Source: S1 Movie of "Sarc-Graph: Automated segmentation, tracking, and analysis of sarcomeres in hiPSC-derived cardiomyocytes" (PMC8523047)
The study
The authors present software that finds and tracks z-discs and sarcomeres in movies of beating human iPSC-derived cardiomyocytes, and test it on synthetic and real movies.

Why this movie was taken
It is one of five experimental examples, from previously published data. The cells are on fibronectin-coated glass; GFP on the z-disc protein titin (TTN-GFP) labels z-discs, shown in grey. 100X objective, at least 30 frames per second; no clock or scale bar. Left: the cells with tracked sarcomeres as small coloured marks (red = most contracted, blue = relaxed) and a circle/ellipse with crossed lines, a schematic of the average deformation gradient of all tracked sarcomeres. Top right: average principal stretches λ1 (black, by definition the smaller) and λ2 (grey) against frame number; 1 means no change from the reference frame. Bottom right: normalized sarcomere length, individual traces in faint grey, mean in black. Both plots show the whole movie throughout; red dots mark the current frame.

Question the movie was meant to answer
How do individual sarcomere lengths and the average deformation of the tracked region change over time, in what direction, and how well do the sarcomeres agree with each other?

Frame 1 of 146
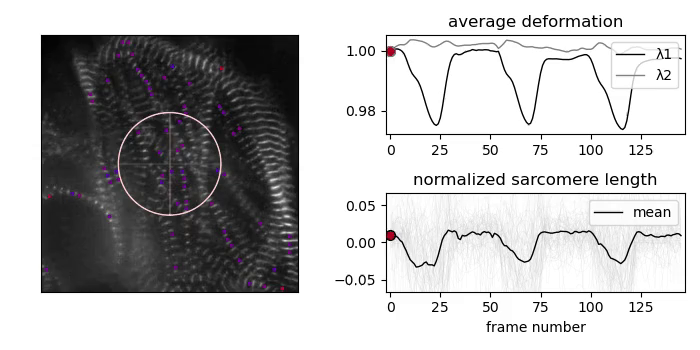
These human cardiomyocytes are packed with myofibrils, chains of sarcomeres joined end to end at z-discs, which TTN-GFP marks as repeating bands. In cardiac muscle generally, an action potential releases calcium, myosin pulls actin filaments anchored at neighbouring z-discs toward each other, and the sarcomere shortens. As calcium is pumped away, titin and the surrounding elastic structures help restore its length.

The main cell has wide, laterally aligned z-discs in a thick bundle following its outer edge, while thinner interior myofibrils appear as rows of dots, mostly along the same long axis but fanning into other directions near the base. This uneven architecture is typical of immature iPSC-derived cells on stiff glass, where adhesions probably resist shortening. The movie asks how far individual sarcomeres shorten, how well they agree, and how their shortening adds up to directional deformation. Tracked sarcomeres are sparse and mostly interior, so the average under-represents the edge bundle.

The cell is now at rest between beats: mean sarcomere length sits about 1% above its normalization value, near its plateau, and both stretches equal 1, though by definition in this reference frame. Most marks are intermediate and a few read contracted, so individual lengths already differ. The full traces show three beats about 46 frames apart, at most 1.5 s at this frame rate.

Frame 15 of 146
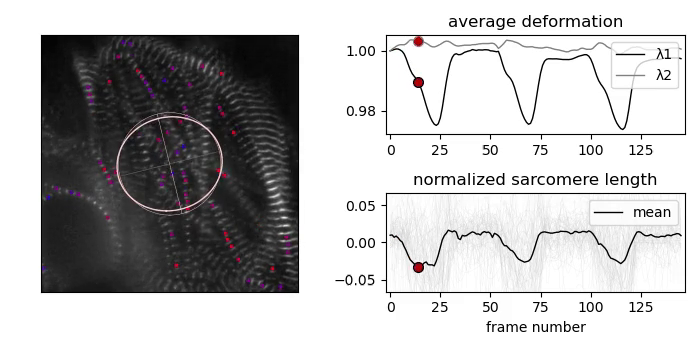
The first beat has begun: calcium has probably reached the myofilaments, and the tracked sarcomeres shorten from about 1% above to just over 3% below their normalization length. Most of that fall comes between frames 6 and 13, then levels off.

Activation or load is uneven, and contraction spreads in order. A central myofibril reads contracted by frame 10, the row toward the base by 13; by 15 the central row has eased while the basal row stays short. The row along the border with the neighbouring cell is only beginning to shorten at 14–15. A few central sarcomeres and the far part of the neighbouring cell's row instead read long, possibly because stronger sarcomeres in series stretch them, or because they activate later; the sarcomere of that row closest to the main cell is already shortening.

The region has shortened only about 1% (λ1 near 0.99) and is still shortening as mean sarcomere length bottoms out. Resisting adhesions and sarcomeres still to shorten could explain this lag. From frame 10 the shortening axis settles along the main myofibril direction, with slight widening across it (λ2 about 1.003); its earlier swings mean little, since both stretches were near 1.

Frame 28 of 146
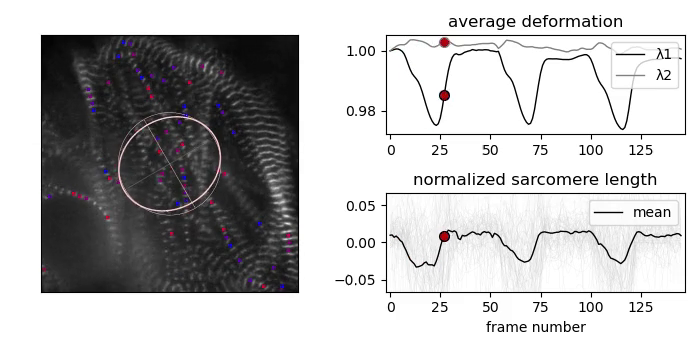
The tracked sarcomeres pass from holding force into rapid relaxation. Their mean length stays near −3% until about frame 23, then rises to nearly +1% by 28, faster than it fell, probably as calcium is pumped away and cross-bridges let go.

The region keeps shortening through that hold, with λ1 falling from 0.99 to 0.975 by frame 24, because shortening moves to other rows: the border row and the upper interior myofibril become contracted only at about 16–18. The mostly untracked edge bundle is late too. Its z-discs near the base draw together by roughly 5–10%, most strongly at about frames 24–28, so adhesion drag alone cannot explain the lag. At 28 λ1 is only 0.985, so regional recovery also trails the tracked mean.

Relaxation is staggered. Basal sarcomeres begin to read long by 24, while the border row stays contracted through 27 and is only a mix of long and short at 28. The neighbouring cell's row is at its shortest at about 27–28. In isolated myofibrils, a few weaker sarcomeres give way first and speed relaxation [PMC7932984]; that may happen here. The shortening axis tilts by roughly 15°, more than half of it before recovery starts, so late recruitment and uneven release probably both contribute. At 28 the edge bundle's z-discs are crowded and out of register, a crowding that built up over several frames, which favours uneven sarcomere lengths over motion blur.

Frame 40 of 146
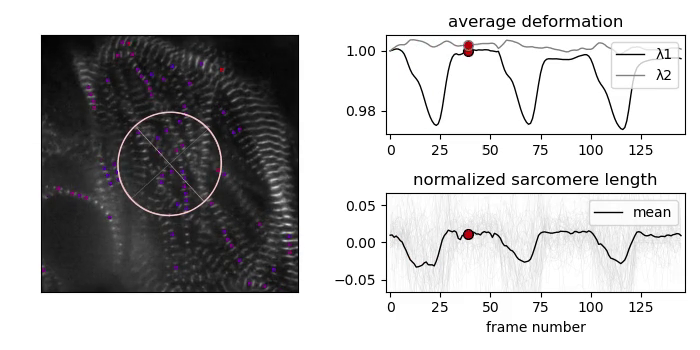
The first beat ends as the last active sarcomeres let go and the myofibrils recoil to rest. Mean sarcomere length peaks near +1.6% by frame 30, while the region is still catching up: λ1 climbs quickly from 0.985 to about 0.998 by 32, then creeps to 1.00 by 40. The edge bundle helps to explain this. At frame 30 the z-discs in its lower half are still several percent closer than at rest, and they spread back only by about 34. The slow tail probably reflects residual cross-bridges or viscous drag.

Individual lengths also converge. At 28 short and long sarcomeres sit side by side in central myofibrils; by 34 most read intermediate. Most of those along the neighbouring-cell border overshoot to long at 30–32, then settle. At the same moment an upper stretch of the edge bundle is about 4–8% longer than at rest, beside the still-short stretch. Both fit late-active sarcomeres stretching released ones, with titin's elasticity probably evening out lengths once active force fades.

By about 34–35 the edge-bundle z-discs have regained their regular spacing, so their crowding was reversible, not lasting disruption. Mean length dips to about +0.4% at 35–36 without matching regional shortening, while isolated marks, including one in the edge bundle and the last one of the myofibril near the main cell's upper side, read contracted; local length change or tracking error explains this better than a new contraction. With both stretches near 1, the axis's further rotation carries little meaning.

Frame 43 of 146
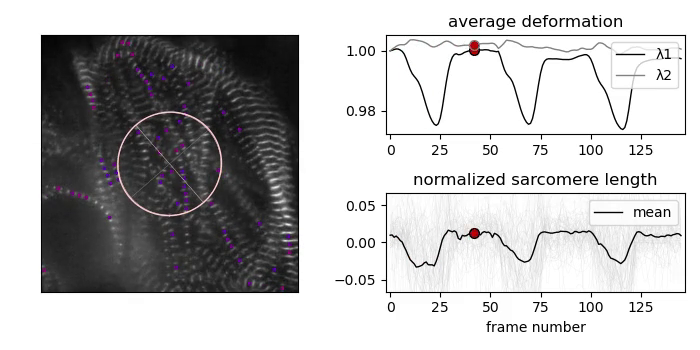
The cells are resting between beats, and the tracked sarcomeres hold their length: the mean stays near +1.2%, λ1 near 1.000 and λ2 near 1.002. Calcium is probably low, with few cross-bridges attached, so titin and the surrounding adhesions would set the length. The full traces put the next shortening about ten frames away.

Agreement between sarcomeres is now close but not perfect. Nearly all read intermediate, yet the neighbouring cell's row and the myofibril near the main cell's upper side stay slightly shorter than the central and border rows in all four frames. This steady difference suggests uneven resting tension or incomplete relaxation, though how each length was normalized could also produce it. A short-reading sarcomere inside the edge bundle becomes intermediate by frame 42, too small a change to distinguish from tracking noise. The deformation axis swings at 42 and returns at 43, which confirms that its direction means little at rest.

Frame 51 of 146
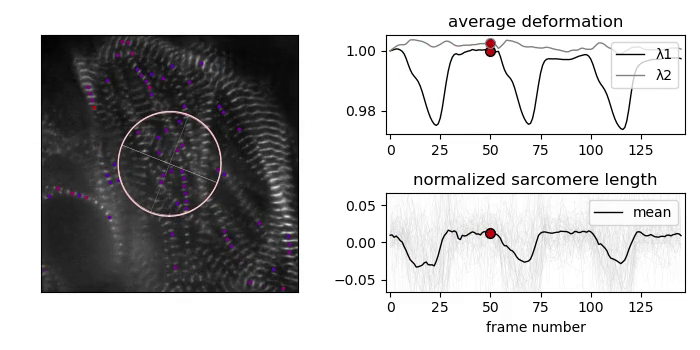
The cells are still in diastole, and the second beat has not begun: mean sarcomere length stays near +1.2% and λ1 near 1.000. The tracked myofibrils therefore start the next contraction from almost the same length as the first, so the intervening beat left no measurable net shortening. That fits calcium staying low while titin and the adhesions hold length. The full traces place the next shortening within a few frames.

Individual sarcomeres vary more than the flat mean suggests. The last tracked sarcomere of the myofibril near the main cell's upper side reads clearly contracted from about frame 48, and the neighbouring cell's row becomes more mixed by 51. These could be early local activation, but a brief contracted reading in the edge bundle at 50 shows that tracking noise can look similar. The deformation axis turns gradually by roughly 30°, yet the stretches differ by only about 0.2%, so this is not evidence of a directional pull.

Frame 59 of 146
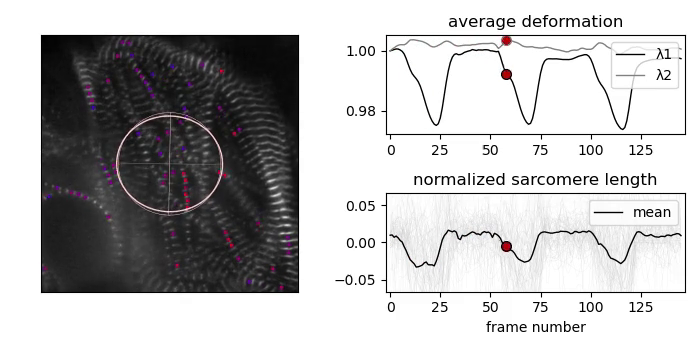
The second beat is under way: a new calcium rise has probably reached the myofilaments, and the tracked sarcomeres shorten from about +1.2% to −0.5%. The cells hold rest length until about frame 55, apart from a one-frame dip at 52; then λ1 drops to 0.992 by 59.

The central myofibril starts to shorten by 56 and reads strongly contracted by 58; the basal row follows one or two frames behind, at 59, much as in the first beat. Such repetition suggests lasting local differences in strength, load or calcium delivery rather than chance. Sarcomeres along the neighbouring-cell border still read long at 58 and reach only intermediate at 59, so they again act late or are being stretched.

From 56 the shortening axis locks onto the central myofibril's direction, and λ2 rises to about 1.0035, slight widening across it. Regional shortening lags less at this onset than in the first beat, so that lag is not fixed. The short sarcomere near the upper side now reads long, which argues against early activation there.

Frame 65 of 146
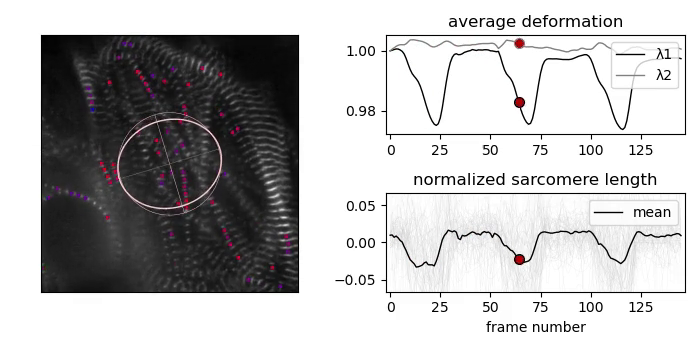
The second beat is spreading to later sarcomeres, and regional shortening speeds up as they join. The tracked mean falls steadily from about −0.5% to −2.3%. λ1 slows to a gentle decline near 0.991 until about frame 61, then drops faster to 0.983 by 65.

The central and basal rows stay short throughout. From about frame 63, the row along the neighbouring-cell border reads contracted, and a myofibril higher in the interior follows by 65. The border row also started late and released late in the first beat, so it probably runs late as a whole, through delayed calcium, slower force development or early stretch by stronger sarcomeres. Most of the neighbouring cell's row reads intermediate or long while its sarcomere closest to the main cell is contracted, and some central sarcomeres also read intermediate or long, so agreement remains poor.

The shortening axis rotates by 15–20° as these rows join, while λ2 slips to about 1.0025. Late recruitment can therefore tilt the axis while force is still rising. The regional lag behind the early rows likewise need not come only from untracked sarcomeres.

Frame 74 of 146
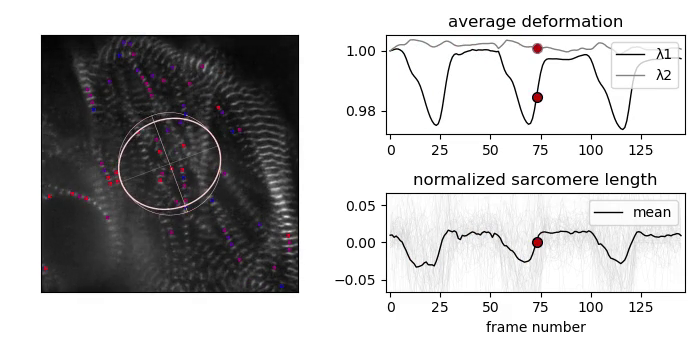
The second beat peaks and turns into relaxation, and the sarcomeres that shortened first let go first. The tracked mean bottoms near −2.6% around frames 67–69, then rebounds to about 0% by 74, faster than it fell. It reaches a shallower, briefer minimum than in the first beat, yet λ1 again falls to about 0.976. The rows follow one another with nearly the same delays in both beats, so extra staggering is unlikely; the sparse tracking probably misses contributors. The edge bundle is one: its z-discs near the base draw together by up to 6–13%, most strongly at about 70–74.

The basal row begins to release from about frame 70 and the lower central myofibril by 71–72, while the border row stays short until 73 and is only partly released at 74. Edge-bundle sarcomeres farther from the base keep shortening to about −8% at 74, as the tracked mean recovers. Most of the neighbouring cell's row turns from intermediate to contracted by about 72 and stays short, as it did late in the first beat. Its sarcomere closest to the main cell shortened about ten frames earlier, so that cell is not simply late throughout; delayed activation, slower calcium handling, or early stretch of the rest of the row could explain it. Late sarcomeres may be stretching the early releasers. Regional recovery lags again, with λ1 only 0.985.

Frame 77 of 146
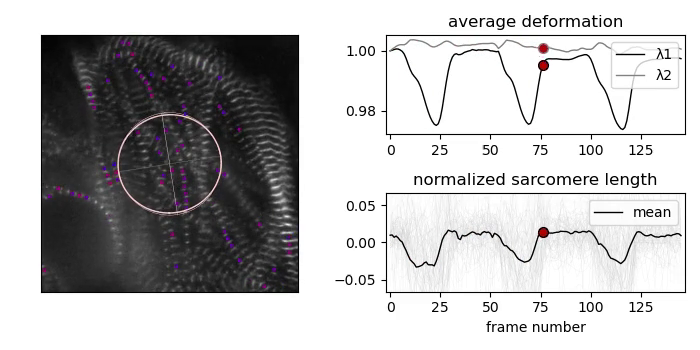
The last active sarcomeres are letting go, and stored elastic strain brings the second beat to its end. The tracked mean rises from about 0% to +1.3%, mostly by frame 75, while λ1 climbs from 0.985 to 0.995 and is still rising at 77. The tracked sarcomeres are thus nearly back at rest length before the region is, as in the first beat; part of the edge bundle is still about 5–9% short at 75, which helps to explain it.

The mean hides an exchange of length. At 75–76 the border row holds long and short sarcomeres side by side, and some central ones still read short; by 77 most marks are intermediate. This again suggests late-active sarcomeres stretching released ones until force fades. The neighbouring cell's row stays short until 76 and is only partly released at 77, so it is again the last tracked row to let go.

The full trace shows λ1 levelling near 0.997 rather than 1.000, although mean sarcomere length recovers fully. Residual tension in untracked myofibrils, slight adhesion slip, or tracking drift could explain this.

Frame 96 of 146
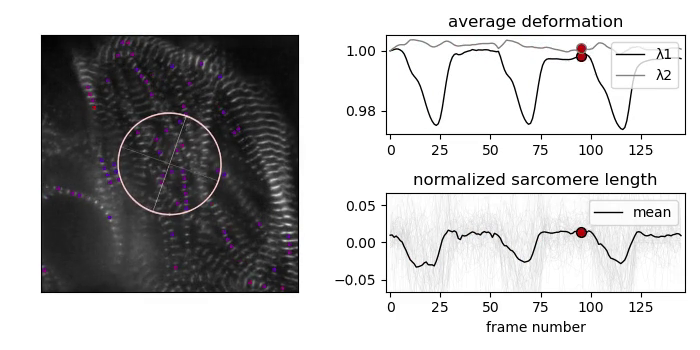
The cells are in their second diastole: relaxation is complete and the tracked sarcomeres hold near +1.3%, probably with calcium low and titin and the adhesions setting length. The neighbouring cell's row, last to let go, reads mostly intermediate by about frame 79, so that cell finishes relaxing well before the next beat, which the full traces place a few frames away.

Regional shape still drifts. λ1 reaches 0.997 by frame 79, stays there until about 90, then creeps to about 0.9985 at 96, while λ2 sinks to about 1.000 and recovers to 1.001. Because both stretches sit below their first-diastole values and the mean sarcomere length does not, residual myofibril tension or permanent adhesion slip now looks less likely than slow whole-cell settling or focus or tracking drift.

The end sarcomere of the upper-side myofibril again reads contracted from about frame 88, as it did late in the first diastole. This recurrence makes random noise unlikely; local tension, early activation or a repeatable tracking error is possible.

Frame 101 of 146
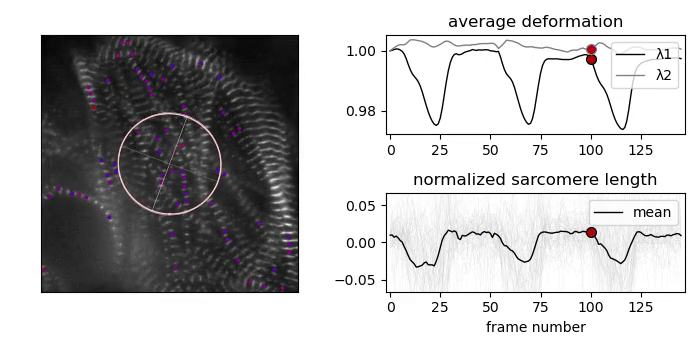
The third beat is just starting: calcium has probably begun to reach some of the myofilaments, but the tracked sarcomeres have not yet shortened on average. Their mean holds near +1.4%, while λ1, flat near 0.9985 until frame 99, slips to about 0.997 at 101. That drop is small, but the full trace shows it leads straight into the next contraction. Regional shortening now slightly precedes the tracked mean instead of lagging it, so early force probably comes from untracked or only a few sarcomeres, with the rest held at length or slightly stretched. Onset comes about 46 frames after the last, so the rhythm is regular.

One central sarcomere reads contracted at 98–100 and eases by 101, which could be early local activation or tracking noise. The neighbouring-cell border row stays long and the central myofibril mostly intermediate to long, so neither shows activation yet. The end sarcomere near the upper side still reads contracted.

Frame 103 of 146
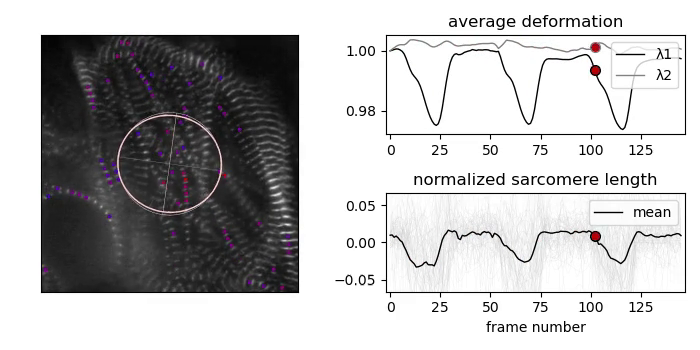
The third beat takes hold in the central myofibril, which again leads. Probably as calcium reaches its filaments and cross-bridges form, its sarcomeres go from mostly intermediate or long at frame 101 to strongly contracted at 103. The upper part of the row shortens slightly first at 102. A sarcomere nearer the edge bundle also turns from long to contracted, and the basal row begins to shorten. The border row still reads long and the neighbouring cell's row intermediate to long, so the tracked mean falls only from about +1.4% to +0.8%.

Regional shortening is already clearer, with λ1 dropping from 0.997 to about 0.9935, and its axis turns toward the central myofibril's direction. Early force from only part of the sarcomere population would explain both. A central lead in all three beats strengthens the case for lasting local differences in activation or load.

The upper-side end sarcomere eases from contracted to intermediate as the beat begins, as it lengthened in the second, which argues against early activation and favours a short resting length followed by stretch.

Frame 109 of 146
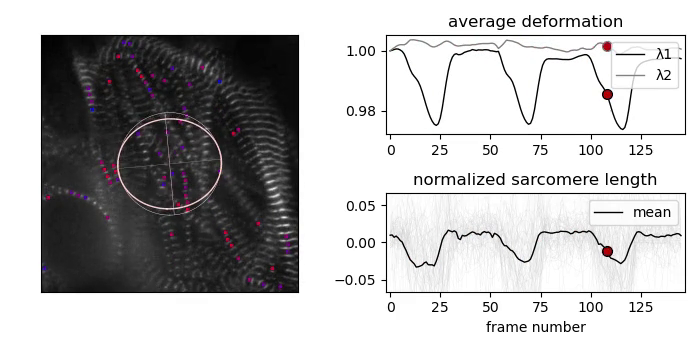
The third beat spreads from the central myofibril to later-acting rows, in nearly the same order as the second. The basal row reads strongly contracted by frame 106–107, with sarcomeres just inside the edge bundle at about the same time, and the upper interior myofibril only begins to shorten at 108–109. The neighbouring-cell border row stays long until about 105, then reads contracted by 109, about eight frames after onset, as before. A consistent delay favours lasting differences in calcium delivery, force development or load.

Shortening comes in two steps. The tracked mean falls from +0.8% to −0.2% by 105, stalls for a frame, then reaches −1.2%. λ1 slows near 0.989–0.987 before quickening to 0.9855 as the late rows join, and its axis turns by about 15°, supporting the link between late recruitment and tilt.

The neighbouring cell's row is divided. Most of its sarcomeres stay intermediate or lengthen, while the one closest to the main cell begins to shorten, so early stretch of the rest is as plausible as a late start. Some central sarcomeres and the upper-side end sarcomere now read long, probably stretched by stronger partners in series.

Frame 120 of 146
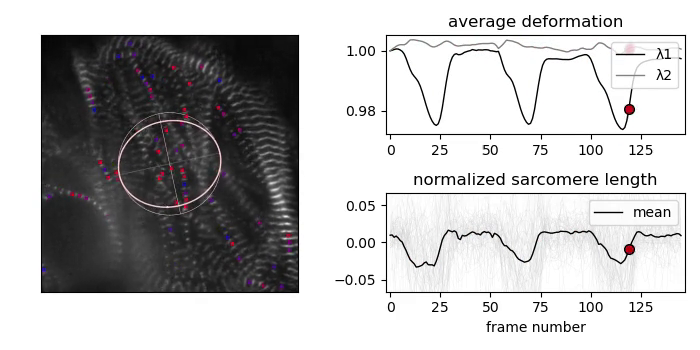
The third beat peaks and turns into relaxation, again with early-contracting sarcomeres letting go before late ones. The tracked mean falls to about −2.9% at frame 116 and λ1 to about 0.974 one frame later. The region shortens as much as in earlier beats, so there is no sign of weakening. The edge bundle contributes again: its z-discs near the base draw together by up to roughly 5–14%, most strongly at about 117–119.

The basal row starts to release at 116–118, probably as calcium is cleared and cross-bridges detach there; by 120 it reads mostly intermediate or long, and the central myofibril mixes short and long sarcomeres. The border row stays contracted through 118–119 and only partly eases by 120. Most of the neighbouring cell's row goes from intermediate or long to contracted between 118 and 120, while the main cell relaxes; its sarcomere closest to the main cell had been short since about 112. That repeated split suggests that most of the row is either activated late or held stretched until its early part weakens.

The mean has recovered to −0.9%, but λ1 only to about 0.98. λ2 dips to about 0.999 at the peak, so the slight widening disappears; late-acting myofibrils pulling across the main axis could explain this, but the change is small.

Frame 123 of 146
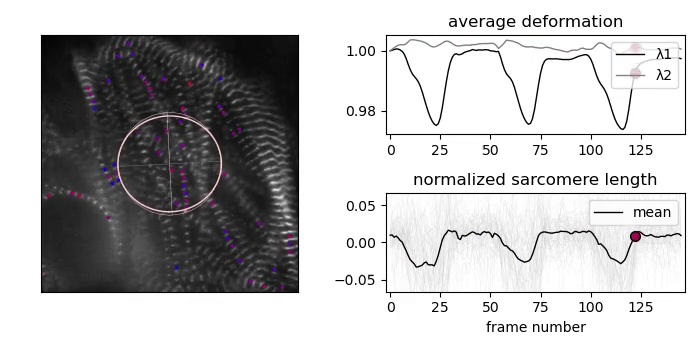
The third beat is in its fast relaxation phase: calcium has probably fallen enough for the remaining cross-bridges to detach, and strained titin and adhesions pull the sarcomeres back out. The tracked mean climbs from −0.9% to +0.8% in three frames, nearly to rest. λ1 rises quickly to about 0.99 by frame 122, then begins to slow near 0.993, so regional recovery trails the tracked sarcomeres for a third time.

The border row switches from mostly contracted to mostly long, passing through a mix at 120–122. The central myofibril holds one long sarcomere among short ones through 121; its neighbours then lengthen to intermediate, so the contrast fades. The edge bundle shows the same exchange: at 121–123 part of its lower half is still about 5–9% short, while a stretch farther from the base is pulled about 6–13% beyond rest at 123. All fit released sarcomeres being stretched until their partners let go.

The neighbouring cell's row stays short through 122 and only starts to ease at 123, again the last tracked row to release. The shortening axis meanwhile swings back by roughly 10°, probably because the late-acting rows stop pulling.

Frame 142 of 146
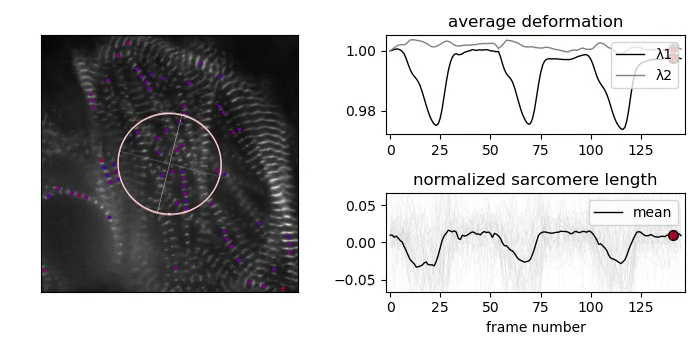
The third beat is over and the cells are back in diastole, probably with calcium low and titin and the adhesions again setting length. The tracked mean peaks near +1.4% around frame 126, then eases to about +0.8% by 129–133 and ends near +1.0%, slightly below the earlier plateaus. A dip also followed the first beat but not the second, so it is not a fixed part of relaxation; a few short-reading sarcomeres could produce it.

Regional recovery trails again, with λ1 still near 0.996 at 126 and levelling at about 0.997 from 133. This matches most of the second diastole, so the small loss of resting length did not accumulate, which argues against adhesions slipping with every beat.

Most interior sarcomeres converge on intermediate lengths by about 129. The neighbouring cell's row eases more slowly and stays slightly short and mixed, while border sarcomeres keep short and long neighbours side by side, consistent with uneven resting tension or tracking error. With stretches nearly equal, the axis's turn means little.

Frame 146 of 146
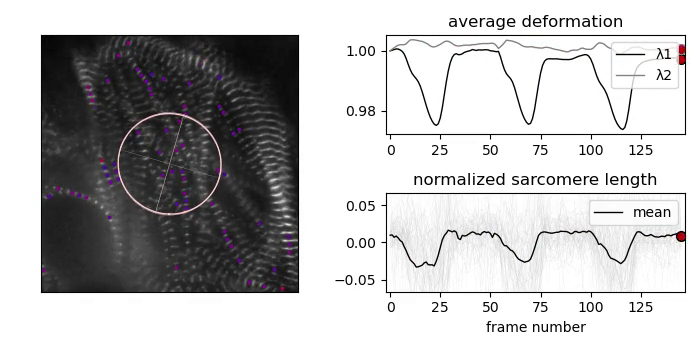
The cells are still in diastole, and no fourth beat is yet clear. Calcium is probably still low, with titin and the adhesions setting length. The tracked mean holds near +1.0%, then slips to about +0.8% in the last frame, and λ1 eases very slightly to about 0.997. With λ1 minima about 46–47 frames apart, the next contraction is due about now, so this could be its first trace. However, the mean dip is no larger than earlier resting fluctuations, and the central myofibril, which led all three beats, still reads mostly intermediate to long.

Across the movie, the region shortened repeatedly by about 2.5%, mainly along the myofibrils and with little change across them. The sarcomeres share a rhythm but not a phase: the central row leads, the border row follows, and most of the neighbouring cell's row comes last, in every beat. The largely untracked edge bundle also shortens, and parts of it release late. That staggering, together with sparse tracking, probably explains why mean sarcomere length and regional shortening do not match in time.

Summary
These human cardiomyocytes shorten when myosin pulls neighbouring z-discs together, and titin and other elastic structures then restore sarcomere length. Calcium, the probable trigger, was not imaged. The cells beat three times, with λ1 minima near frames 24, 70 and 117, about 46–47 frames apart (at most about 1.6 s). In each beat the tracked mean fell from about +1% to between −2.6% and −3.3%, while the region shortened about 2.5%, mostly along the main myofibrils.

Shortening was staggered in all three beats. The central myofibril led, the basal row followed within one or two frames, the row bordering the neighbouring cell reached half-contraction about six frames after the central row (at most 0.2 s), and most of the neighbouring cell's row about fifteen frames after it (at most 0.5 s). Early rows let go while late rows still pulled, and mean sarcomere length recovered before the region did. The edge bundle, mostly untracked, also shortened: its z-discs near the base drew together by roughly 5–10%, and parts of it were still short while the tracked mean recovered. Between beats, at about frames 34–55, 79–99 and 129–146, most sarcomeres returned to intermediate lengths.

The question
The movie answers this partly. The average behaviour is clear: the region shortens by 2.4–2.6% along the central myofibrils (frames 8–24, 56–70, 100–117), with λ2 within about 0.4% of 1. The axis tilts by 15–20° as late rows join or release, and means little at rest.

Agreement is good in rhythm but poor in phase and amplitude. Frame 43 shows mostly intermediate lengths, whereas frame 109 shows contracted and long sarcomeres together, and individual traces spread beyond ±5%. Much of that spread is not random noise: a sarcomere's displayed contraction resembles its own course in another beat (correlation about 0.6) far more than that of other sarcomeres in the same beat (about 0.15). Repeatable tracking errors could add to this, and the tracking is sparse and under-samples the edge bundle.

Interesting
1. The order of contraction recurs: individual sarcomeres keep a similar rank from beat to beat (rank correlation 0.6–0.8). In similar cells on soft gels, heterogeneity was reported as largely random from beat to beat, although single myofibrils ranged from fixed to random [PMC13574337]; these cells look nearer the fixed end, with only three beats to judge. Local calcium delivery, myofibril strength or load could set the order. I am fairly confident of the order, but not the cause. Fast calcium imaging alongside TTN-GFP, then softer substrates, would separate activation from load.

2. Some sarcomeres lengthen while others shorten. The end sarcomere near the upper side is short at rest but long during contraction in the second and third beats, most of the neighbouring cell's row stays long or intermediate while its sarcomere closest to the main cell shortens, and part of the edge bundle is stretched beyond rest as an adjacent part is still short (frames 30 and 123). Weak or already released sarcomeres may be stretched by stronger partners in series. I am moderately confident, because the edge-bundle stretch can be seen in the z-discs themselves, though tracking errors could mimic the single marks. Manual z-disc tracking over many beats, or cutting one myofibril by laser, would test it.

3. Resting λ1 settles near 0.997 after the second beat, not 1.000, without falling further after the third. Residual tension or slow cell settling is possible, but confidence is low because focus or tracking drift could explain it. Longer recordings with fiducial beads and a myosin inhibitor would help.

